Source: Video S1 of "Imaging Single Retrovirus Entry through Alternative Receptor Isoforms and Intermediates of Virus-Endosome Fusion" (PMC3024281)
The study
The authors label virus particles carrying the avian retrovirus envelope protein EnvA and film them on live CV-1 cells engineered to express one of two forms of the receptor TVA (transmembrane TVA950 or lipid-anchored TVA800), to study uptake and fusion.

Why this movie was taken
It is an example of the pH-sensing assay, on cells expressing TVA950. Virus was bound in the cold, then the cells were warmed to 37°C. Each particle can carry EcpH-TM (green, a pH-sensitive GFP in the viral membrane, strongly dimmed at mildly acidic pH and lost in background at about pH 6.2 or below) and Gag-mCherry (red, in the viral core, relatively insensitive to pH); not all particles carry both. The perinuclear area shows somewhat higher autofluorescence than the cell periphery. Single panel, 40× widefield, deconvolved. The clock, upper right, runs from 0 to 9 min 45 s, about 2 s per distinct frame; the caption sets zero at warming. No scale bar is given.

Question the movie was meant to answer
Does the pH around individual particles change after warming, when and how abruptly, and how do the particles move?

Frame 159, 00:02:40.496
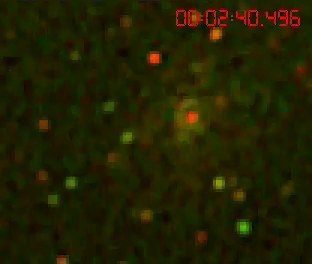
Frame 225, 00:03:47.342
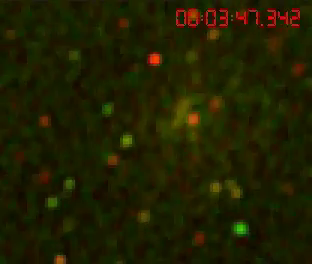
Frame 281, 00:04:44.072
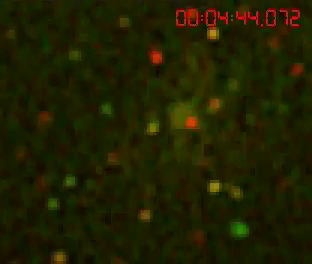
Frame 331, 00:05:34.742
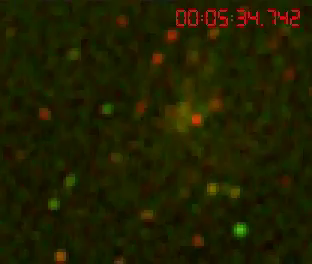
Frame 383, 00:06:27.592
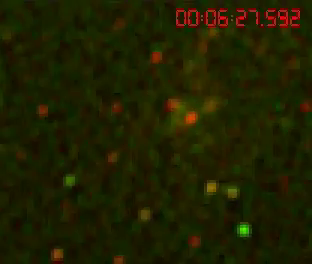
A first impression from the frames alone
Two kinetic classes of acidification on one cell: steps of seconds and fades of a minute or more. Seen: two outer double-labelled particles lose EcpH-TM progressively from about 2 min 40 s, while five others lose it within about 1 to 3 s between 4 min 59 s and 8 min 49 s, with Gag-mCherry kept. The slow ones come first and make no long run, whereas four of the five fast ones follow a displacement. Known from other work: endosomes can acquire early markers gradually or by merging. Inference: the step and the fade may report merger and in-place maturation, or two vesicle sizes or pump loads.

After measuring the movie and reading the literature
Some virus particles acidify slowly, others within seconds
On one cell, two of five clearly measured virus particles lost their pH-sensitive green glow over about a minute and three lost it within one to three seconds, a mix the authors already describe, and one of the three showed a fast drop followed by a slow one, so two separate classes are not shown.

Virus particles on this one TVA950 cell do not all enter acid at the same speed, but two separate classes are not shown. The test that would show them, a distribution of many drop times, cannot be run on five clean events.

Two of the five lose green slowly. The left one takes about 61 frames (about a minute) from 10 to 90% of its loss, the right one 50 to 91 depending on the fit window. Their red cores persist. An instant drop with the same noise would be measured as at most 11 frames. The green/red ratios fall to 0.22 and 0.29 of earlier values, while four references stay at 0.92-1.04 and one declines to 0.80.

Three results weaken the picture. Both fades start at frames 165-166, just after a focus-like shift in which both particles dip in red too, so focus may shape their onset though not their size. For the right particle three small steps fit slightly better than a smooth fade; for the left the smooth fade wins. And one fast particle is also slow: the lower-right one drops from 99 to 21 in about two frames and then falls to about 4 with a 17-frame time constant.

The reader counted five fast losses with red kept; I can confirm three, at frames 296, 378 and 508. One more lies against the clock, and in two others no red spot can be followed afterwards. Two of the three follow a displacement and one does not, so the link with motion is weak. The paper reports that over 60% of its particles quench without prior movement.

In Video S2 one particle regains green abruptly and then fades for minutes with steady red; its legend says so.

The core of the finding is in the source paper: 10 of 11 TVA950 particles lose green in under 2 s, non-instantaneous fading is named, and fusion with acidic compartments is set against gradual maturation. Fig 3C plots a slower TVA800 case; Figs 1, 2, S1, S3 and S4 add no single-particle widths. The same virus was later imaged with Rab5, which arrives abruptly or gradually and close in time to the pH drop. Minute-scale acidification is published for SARS-CoV-2 particles.

What I did not find in print is the step-then-fade on one particle: seen once, cause untested, two virions in one spot not excluded. Merger for steps and maturation for fades remains an inference, since no endosome marker was imaged.

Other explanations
1. A continuous spread of acidification rates - about 0.5 (may overlap with the best explanation). For: step-plus-tail particle, intermediate Fig 3C trace, n=5. Against: the five widths leave a gap between 3 and 50 frames.
2. Several virions or several partial drops in one spot - about 0.22. For: three steps beat a sigmoid by BIC 7 for the right particle; a step then a tail on the lower-right one; spots cannot be resolved. Against: for the left particle the sigmoid wins by 9-10.
3. Focus or illumination change as the whole cause of the fades - about 0.07; as a contribution to their onset - about 0.4. For: onset at f165-166, red dips in both, one reference ratio falls to 0.80. Against: red recovers in the left particle while green keeps falling; ratios fall 3-5-fold; a green neighbour about 30 px away is steady; compactness unchanged.
4. Photobleaching - about 0.02. Reference ratios stay at 0.80-1.04.
5. Codec colour crosstalk - about 0.03. Red-only spots give green/red 0.04-0.21, which matches the end of the fades, not their start (0.5 and 0.9).

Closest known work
Nearest: PMC3024281 (source, opened): abrupt and non-instantaneous EcpH loss, and the merger-versus-maturation reading. Left as new: only that 2 first fades in this TVA950 movie last about a minute, and that 1 particle steps and then fades.
PMC4065388 (passages read): same virus; Rab5 acquired abruptly in 15 of 22 (TVA950) and 9 of 18 (TVA800) fusing particles, gradually in the rest; EcpH loss close to Rab5 arrival. The passages read do not classify the width of the pH drop.
PMC11359012 (passages read): SARS-CoV-2 particles with pHluorin, half-times 1.4-1.6 min, so minute-scale acidification is known; different virus and cells.
PMC3349758 (searched within only): the one matching passage is a cloning method.

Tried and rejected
Could not be run: a bimodality test (5 clean events), Rab5 co-imaging, V-ATPase inhibition. Rejected as the whole cause of the fades: focus, bleaching, duplicate frames, codec crosstalk. Came out against a smooth fade: the three-step fit of the right particle. The automatic tracker hopped to a neighbour for (54,206) and was re-run with a position limit. Two apparent fast losses were dropped because no red spot could be followed afterwards. A possible slow loss in the bright red particle (158,56) was not used: crosstalk is of similar size. A faulty bootstrap was replaced and a failed script was re-run.

